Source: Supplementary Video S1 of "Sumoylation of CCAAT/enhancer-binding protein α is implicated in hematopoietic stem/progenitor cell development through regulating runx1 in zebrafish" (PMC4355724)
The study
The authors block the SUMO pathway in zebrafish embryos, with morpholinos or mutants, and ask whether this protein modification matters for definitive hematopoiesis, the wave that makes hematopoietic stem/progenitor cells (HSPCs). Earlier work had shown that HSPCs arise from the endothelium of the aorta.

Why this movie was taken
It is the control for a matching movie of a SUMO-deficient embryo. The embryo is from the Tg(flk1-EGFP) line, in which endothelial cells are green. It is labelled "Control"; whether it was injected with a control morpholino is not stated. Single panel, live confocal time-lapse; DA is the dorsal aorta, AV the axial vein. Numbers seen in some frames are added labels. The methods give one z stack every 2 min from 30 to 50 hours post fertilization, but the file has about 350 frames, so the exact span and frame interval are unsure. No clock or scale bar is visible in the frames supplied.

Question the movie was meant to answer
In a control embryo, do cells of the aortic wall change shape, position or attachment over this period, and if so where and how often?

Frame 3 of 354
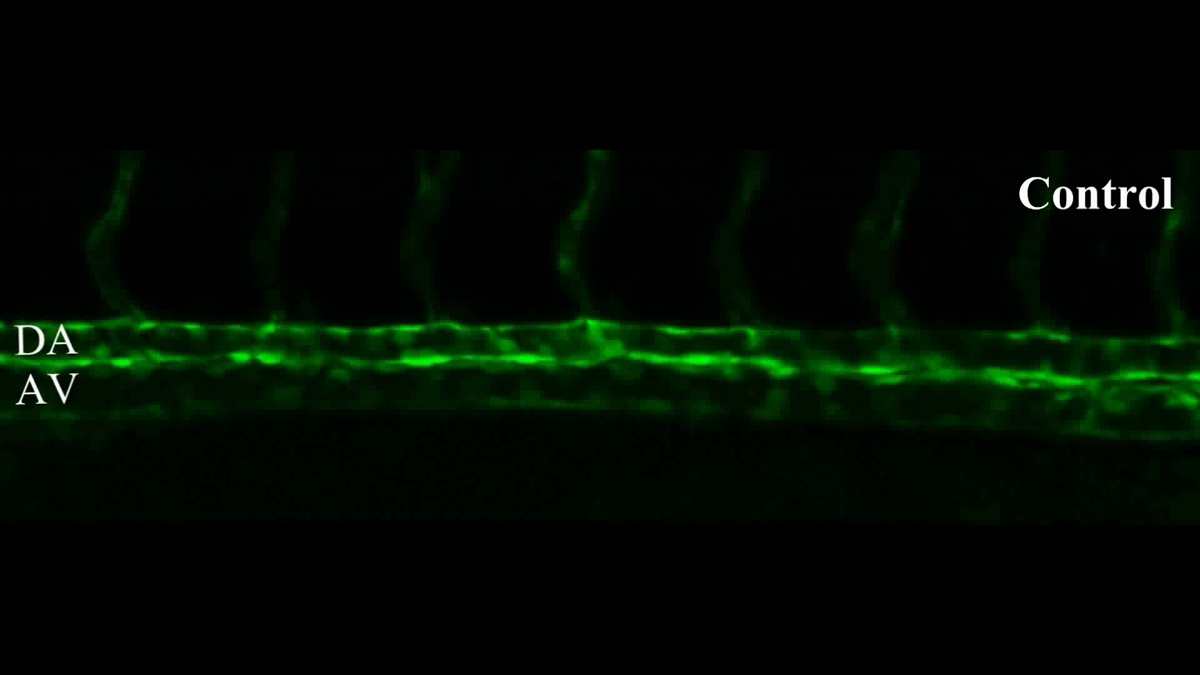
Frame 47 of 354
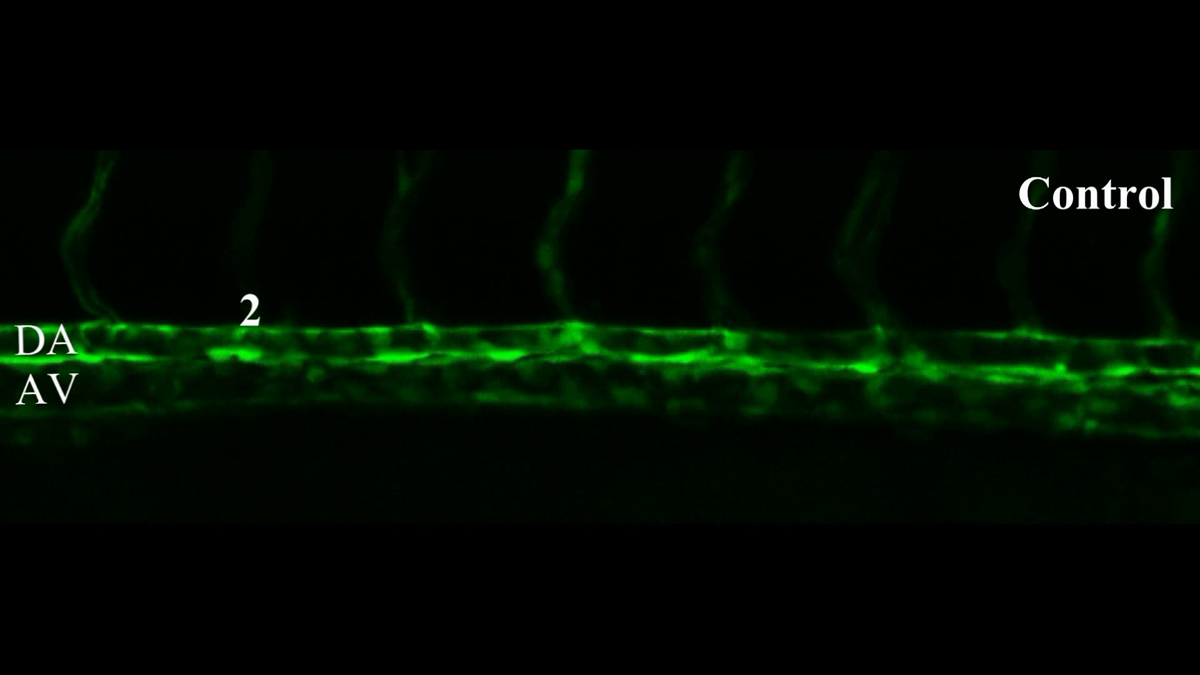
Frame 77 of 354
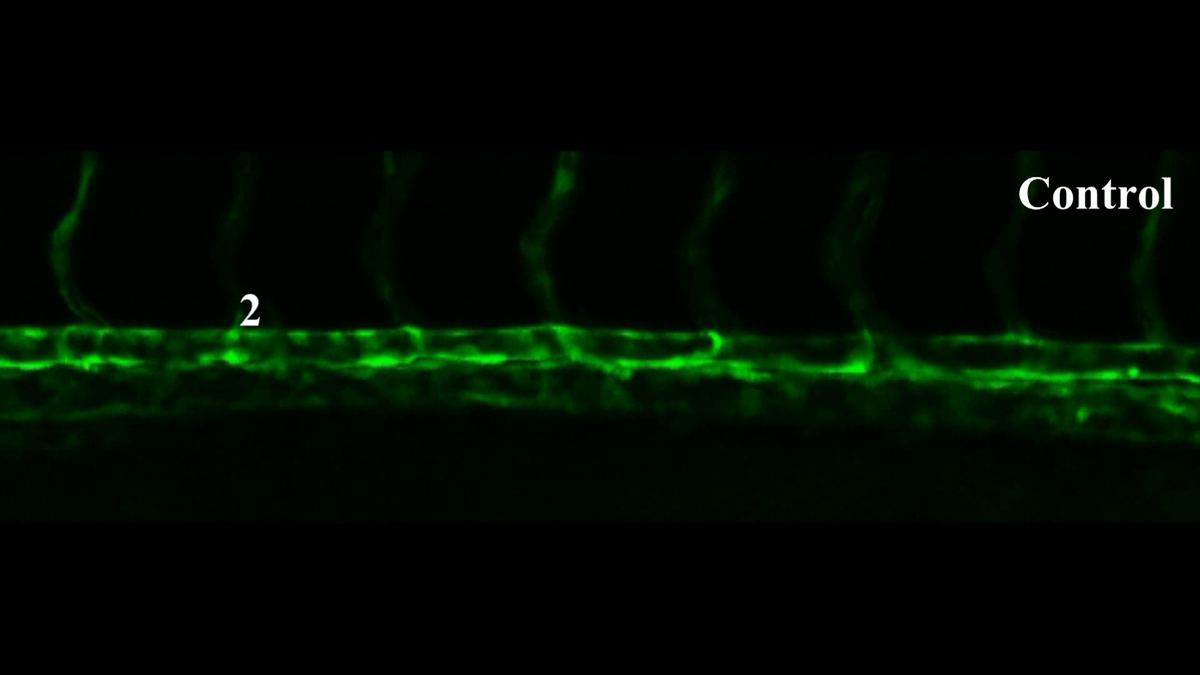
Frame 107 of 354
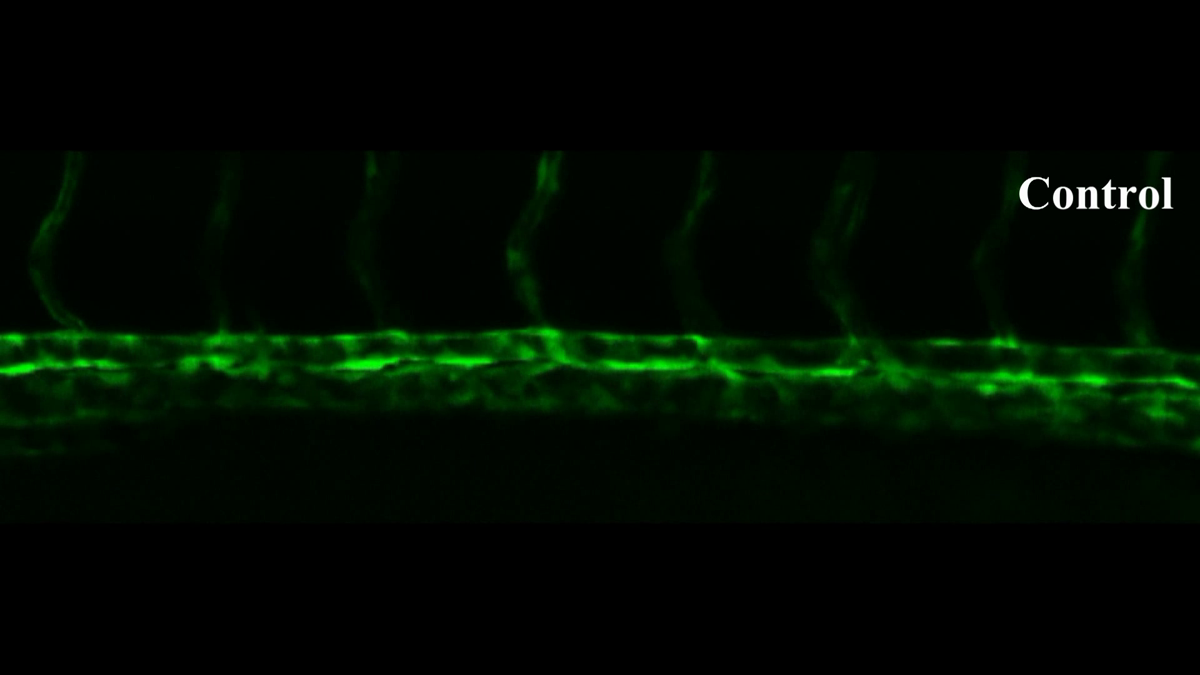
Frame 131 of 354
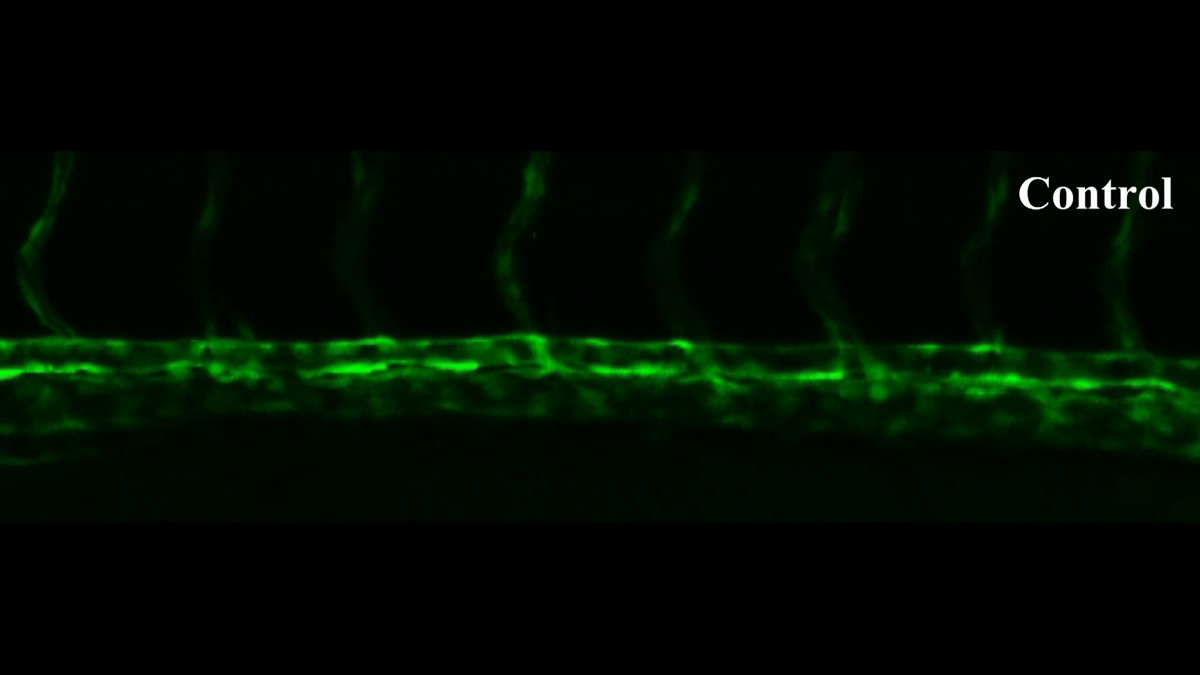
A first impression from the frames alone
An unnumbered EGFP-positive cell or process bulges below the floor, becomes two-pronged, then two small round bodies, and is lost. Seen: a small bulge at 63 is two-lobed at 73, two-pronged at 83 and two separate small bright bodies at 93, and is absent at 103. The bright floor cell above keeps its length. Inference: this could be an emerged or venous cell fragmenting, a crawling cell leaving the plane, or a phagocyte holding endothelial debris. Fragmentation of emerging cells has been described when runx1 is lost, so a similar event in a control would bear on the baseline for the SUMO-deficient movie. Origin from the aortic floor is not shown.

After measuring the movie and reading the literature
A forked cell that becomes one body again
In one control zebrafish embryo, a green cell just under the aorta looks as if it breaks apart, but between the two split-looking stages it appears as one body again, so a crawling cell fits better than a cell falling to pieces, although one colour without depth cannot settle it.

This is one event in one control embryo, in one colour, with no depth and no marker for macrophages, death or blood stem cells. What the cell is, and what becomes of it, is therefore untested.

The first reader saw a green body below the aortic floor bulge, fork, become two dots and vanish, and asked whether a cell falls apart in a normal embryo. Each of those shapes is there, and through frames 63-95 the body is brighter than anything the same detector finds in two neighbouring regions.

The stills missed one step that matters. After the two prongs at 82-84 the object is a single compact body at 87-90, and only then do two round bodies appear at 92-95. A cell that had broken at 83 should not be one body at 88, so the fork is better read as two extensions of one cell, unless two pieces merely overlap in the projection. The object was also not simply gone at 103. Signal moves left through 96-100, becomes faint and irregular, and a single round body appears further along the vein at 112-120. I think it is the same cell, but the link at 101-110 is no stronger than background objects elsewhere. The dim leftward track before 60 is equally weak, and one of two trackers contradicts it.

Some measurements do not help. Summed signal swings from 7 to 24 thousand before the final split, so it shows neither conservation nor loss. The gap between prongs is no brighter than the gap between the later separate bodies.

The most likely reading, at about 65%, is a motile cell below the floor. Blood stem cells leaving the zebrafish aorta are known to extend large processes, crawl in amoeboid fashion and sometimes divide in this space (PMC6105311). Birth from the floor was not seen, so calling it one is an inference, at about 45%. Fragmentation and a macrophage carrying or nibbling green material remain at about 15% each. Macrophages live between these vessels (PMC8115330) and take stem-cell material in the tail niche (PMC9524573).

The SUMO-deficient movie holds one different event, in which a cell turns into several small and ring-shaped bodies at 127-146. With one embryo each it says nothing about rates.

The paper counts floor cells that bud (Fig. 3) and measures cell death only later, in the tail (Fig. S2). It does not mention this cell. The event is real and probably ordinary; the z stack with a macrophage and a runx1 or cd41 reporter would decide.

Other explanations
1. Fragmentation or death (about 15%). For: separate small round bodies at 92-95, abrupt displacement, faint irregular remains at 97-110. Against: single body at 87-90 after the first split; a single round body at 112-120 if it is the same cell; unlike the S2 event, which yields several bodies.
2. Macrophage carrying endothelial debris, or grooming a cell (about 15%). For: macrophages lie between aorta and vein at this age and change shape (PMC8115330); they take up HSPC material in the CHT (PMC9524573). Against: the extensions themselves are green. No marker, so not excluded.
3. Venous process or other (about 5%). A process fixed in place is against the leftward shift of about 80 px between 90 and 96.
Division at 91-92 (about 15%) is a version of the motile-cell reading, not a rival: rounding, then two bodies; division in the sub-aortic space is known (31% of sequences, PMC6105311). Against: two daughters are not followed past 95.
Artefact (under 2%): control regions in a check reject it for frames 63-95.

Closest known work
Nearest: PMC6105311 (opened, passages). Same: kdrl reporter time-lapse, sub-aortic space, large extensions then amoeboid migration, division there in 31% of sequences. Differs: from 48 hpf, birth from the floor seen. Left as new: nothing beyond one more, unmarked example.
PMC11136496 (opened, passages): haematopoietic and venous cells mix in the sub-aortic space, so position does not identify the cell.
PMC8115330 (opened, passages): macrophages between aorta and vein, four shapes, 2.2 um/min.
PMC9524573 (opened, passages): macrophages groom or engulf HSPCs, tracked in the CHT with both labelled.
PMC10362509 (opened, passages): apoptosis of nascent HSCs after mcm10 loss, fixed embryos.
Runx1-loss fragmentation, named by the first reader, was not found in the search; a lead only.

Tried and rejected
Whole-image phase correlation gave almost no drift and was wrong; replaced by intersegmental-vessel matching, -26 px by 61 and -184 px by 354. The tracker without background subtraction mixed in floor and venous cells. A check returned no output; rerun as 29. The repeat-frame count in a check (109 of 110) used too low a threshold; replaced in 29. Withdrawn from my first report: conserved signal at the split, the bridge as evidence of connection, and the path before 60 as shown. Other dots in S1 (x about 1085, frames 50-90; x about 270, frames 246-320) are compact and do not fork. No speeds given: frame interval and scale are uncertain. Not run: a linking null for 101-120 and a scored count of such events in both movies.

